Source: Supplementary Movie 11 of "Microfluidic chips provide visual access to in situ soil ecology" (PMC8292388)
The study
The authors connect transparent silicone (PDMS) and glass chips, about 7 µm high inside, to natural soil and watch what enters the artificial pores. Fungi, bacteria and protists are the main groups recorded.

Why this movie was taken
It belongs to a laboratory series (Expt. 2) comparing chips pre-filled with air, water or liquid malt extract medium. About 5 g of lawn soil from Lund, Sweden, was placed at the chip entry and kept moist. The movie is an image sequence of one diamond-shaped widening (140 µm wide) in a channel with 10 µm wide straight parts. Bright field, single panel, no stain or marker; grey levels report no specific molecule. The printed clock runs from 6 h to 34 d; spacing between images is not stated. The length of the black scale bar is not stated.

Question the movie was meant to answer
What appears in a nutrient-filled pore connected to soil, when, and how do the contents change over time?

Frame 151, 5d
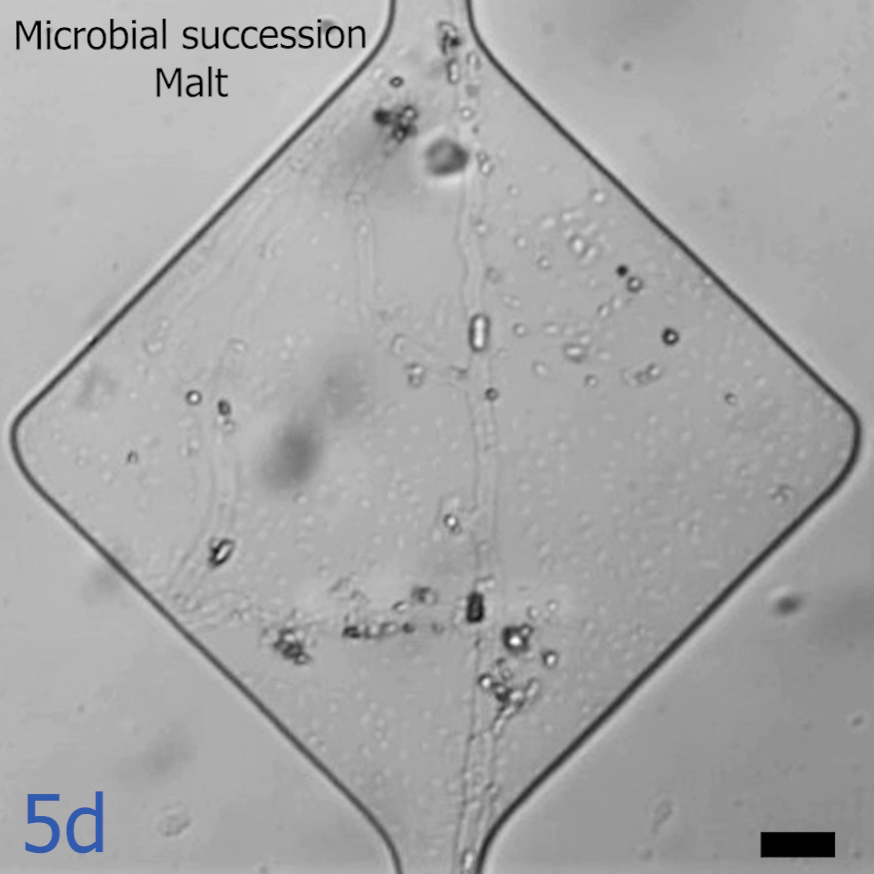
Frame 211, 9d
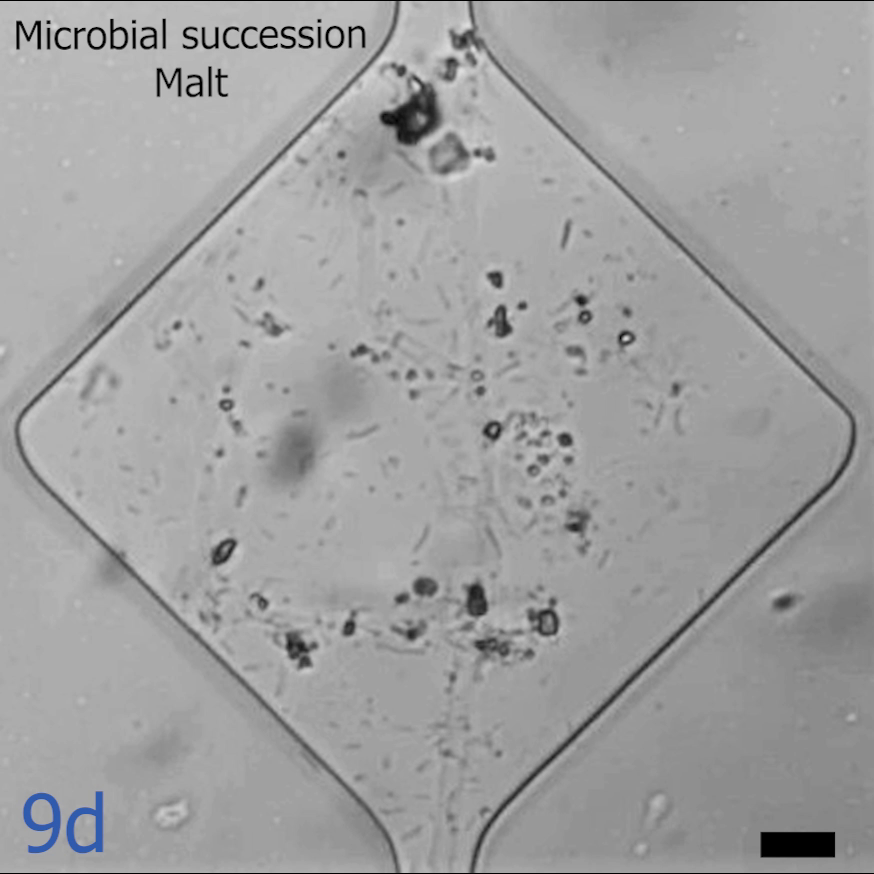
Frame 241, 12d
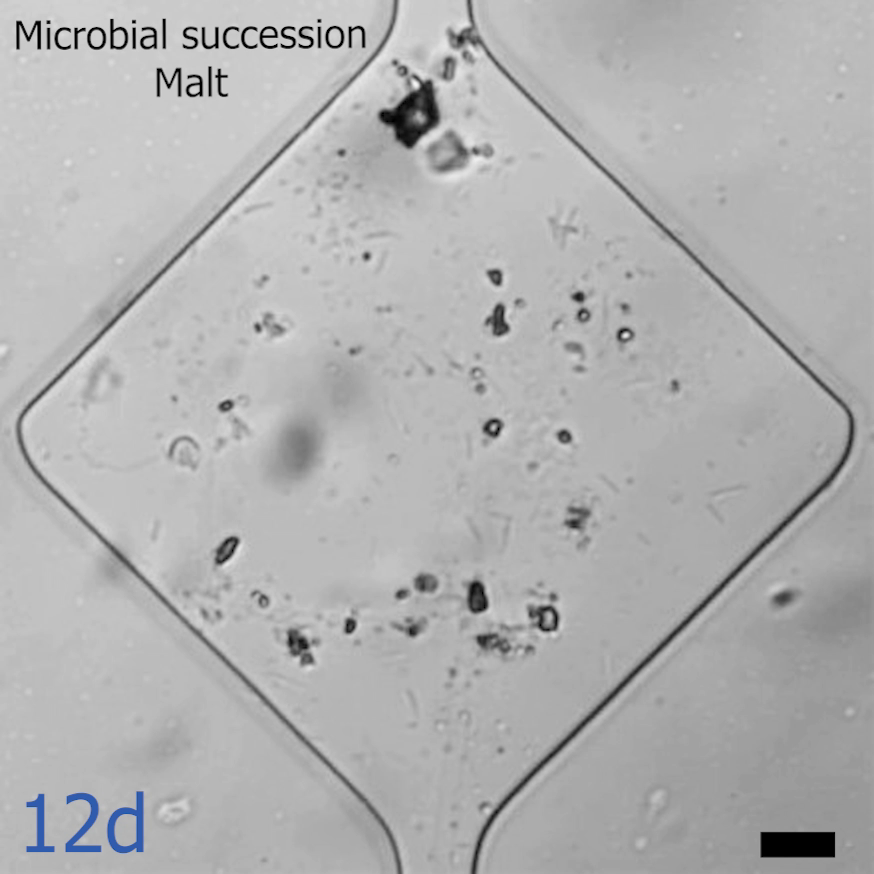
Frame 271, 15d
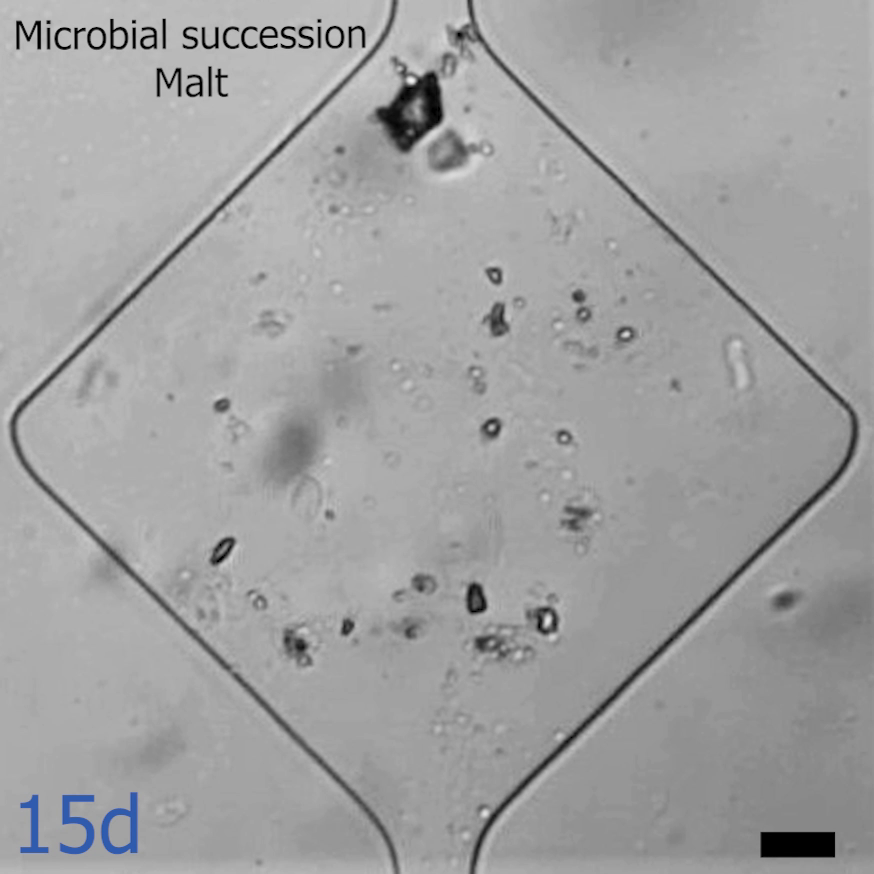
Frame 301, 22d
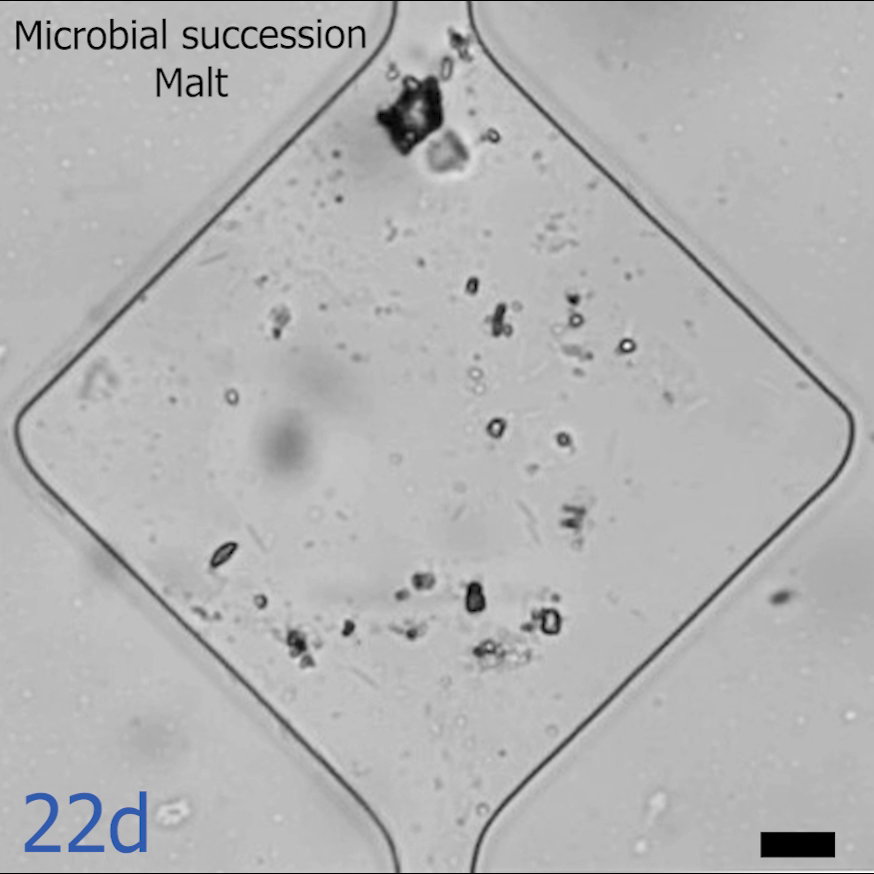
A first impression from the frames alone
A dark faceted body appears after the hypha empties, then enlarges in place as a crystal would. Frames: at 5 d this site holds only a small cluster of grains. By 8 d a very dark, angular body about 10 µm long is there. According to the notes its outline is roughly 30% larger, with sharper facets, at 15 d than at 12 d, while most neighbouring grains keep their size; it then stays much the same to 34 d. Known: bacteria can precipitate struvite, and many fungi secrete oxalate that forms calcium oxalate crystals. Inference: nutrient turnover or release of hyphal contents may have supersaturated the pore water locally, and growth stopped when the ions ran short. The interest is a possible biomineral forming after fungal collapse in a soil-like pore. Its arrival falls in the unseen gap between 5 d and 8 d, so a soil grain carried in is not excluded.

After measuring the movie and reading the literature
A faceted grain seems to enlarge in place
In one nutrient-filled artificial pore joined to soil, one dark angular body appeared over a small cluster of grains between days 5 and 8 and its outline became about a third larger between days 12 and 15 while five neighbouring grains kept their size; crystal growth is the likeliest reason, but the material was not identified and a tilted soil grain is not ruled out.

This rests on one body in one pore, and the tests that would settle it (Raman, polarised light, focal stacks, sterile malt chips) cannot be run on the files. A model test for tilt, which I could run, did not exclude it.

A pore filled with malt medium and joined to lawn soil was photographed twelve times over 34 days; the 360 frames are those stills, each held for 30 frames. At 2 d the site below the upper neck is empty. At 5 d it holds a loose cluster of grains. At 8 d a nearly black angular body about 10 x 8 µm covers it; 85% of the cluster falls inside the new outline. How it got there was not seen.

The body measures 54, 56, 61, 82, 87 and 82 µm² at 8, 9, 12, 15, 22 and 34 d. Only one of the five intervals shows a clear change: 12 to 15 d, +36-41% at every threshold and +37% in unscaled frames. Five of five neighbouring grains changed by -11 to +3%. Edges were sharpest at 15 d, so blur did not inflate it. The old outline lies 98% inside the new one, four sides moved out 0.8-1.0 µm and the knob tip 0.2 µm.

Against growth: widths changed unevenly, from -0.3 to +2.4 µm, and a one-axis stretch such as a tilting grain would give fits nearly as well as uniform enlargement (overlap 0.859 against 0.890). The 8-12 d rise is within reach of control scatter.

I still favour a mineral enlarging in place (about 58%), over a tilted imported grain (22%) and accretion (10%). Identity, mechanism and biological cause are untested; the emptied hypha is only a neighbour in time. None of five other movies shows such a body: the one same-schedule movie, labelled Water, never held one above about 11 µm², but no second malt series exists.

The source paper pictures the body in Supplementary Figure 3c at 8, 15 and 34 d, larger at 15 d, without arrow or comment; Figure 2 plots only colonised distances, and particles are described as soil minerals, some quartz. The nearest paper, PMC8163874, reports octahedral crystals, likely oxalates, in single-fungus soil chips. PMC9666553 filmed carbonate crystals growing in microfluidic pores. What is left as new is a dated enlargement of one body in a chip fed by whole soil: a lead, not a demonstration.

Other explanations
1. Imported soil grain that later tilted or settled to show a broader face, about 22%. For: soil minerals enter (Raman quartz); the 8 d minor axis (7.6 µm) would let it through the neck; a 26% one-axis stretch fits nearly as well as enlargement and widths changed unevenly. Against: four sides moved out, the knob tip barely moved, and the direction of least width change is not perpendicular to that of most (60 and 120 degrees).
2. Fine particles or cells accreting on a grain, about 10%. For: loose particles lie around it. Against: the new rim is as dark as the old body and the edges stay straight.
3. Focus, registration, threshold or contrast artefact, under 5%. Against: neighbours, raw frames, edge sharpness.
4. Something else (pigment, organic precipitate, resting structure), about 5%. Against: angular outline and near-black steep edges.
An imported seed that then acquired an overgrowth is counted in the leading explanation; images cannot separate it from local nucleation.

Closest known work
PMC8163874 (passages opened), the nearest: related PDMS soil chips with single basidiomycete cultures contained loose octahedral crystals (P. cf. subviscida, called likely oxalates) and small crystals on hyphae (L. leucothites). Same: crystals in a fungus-colonised chip. Different: pure cultures, no growth series in the passages read. Left as new here: a dated enlargement of one body in a chip fed by whole soil.
PMC9666553 (passages opened): time-lapse of CaCO3 crystals growing and stopping in microfluidic pores within about 12 h. Different: added bacteria and cementation solution.
PMC4025044 (passages opened): bacterial struvite and other phosphates appear at 3 days and enlarge by 10 days in rich media. Different: wastewater isolates, identified minerals, no chip.
PMC7082560 (passages opened): many environmental isolates precipitate calcium carbonate on agar.
PMC7568533 and PMC5638089 (abstracts only): carbonate in microfluidic drops or volumes.
No paper found shows a crystal growing in a pore fed by whole soil.

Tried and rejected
Defocus halo as the cause (edges sharpest at 15 d). Magnification change (neighbours and raw areas). Steady growth from 8 to 12 d: unproven, as control grains rise 6-9%. My first claim that a tilt is clearly disfavoured: weakened after the model fits. Growth of the pale companion: out of focus and partly covered, no claim. One control table failed at 22 d because of the warped border; redone with local crops. Control grains had moved by 34 d, so the plateau to 34 d has no control.

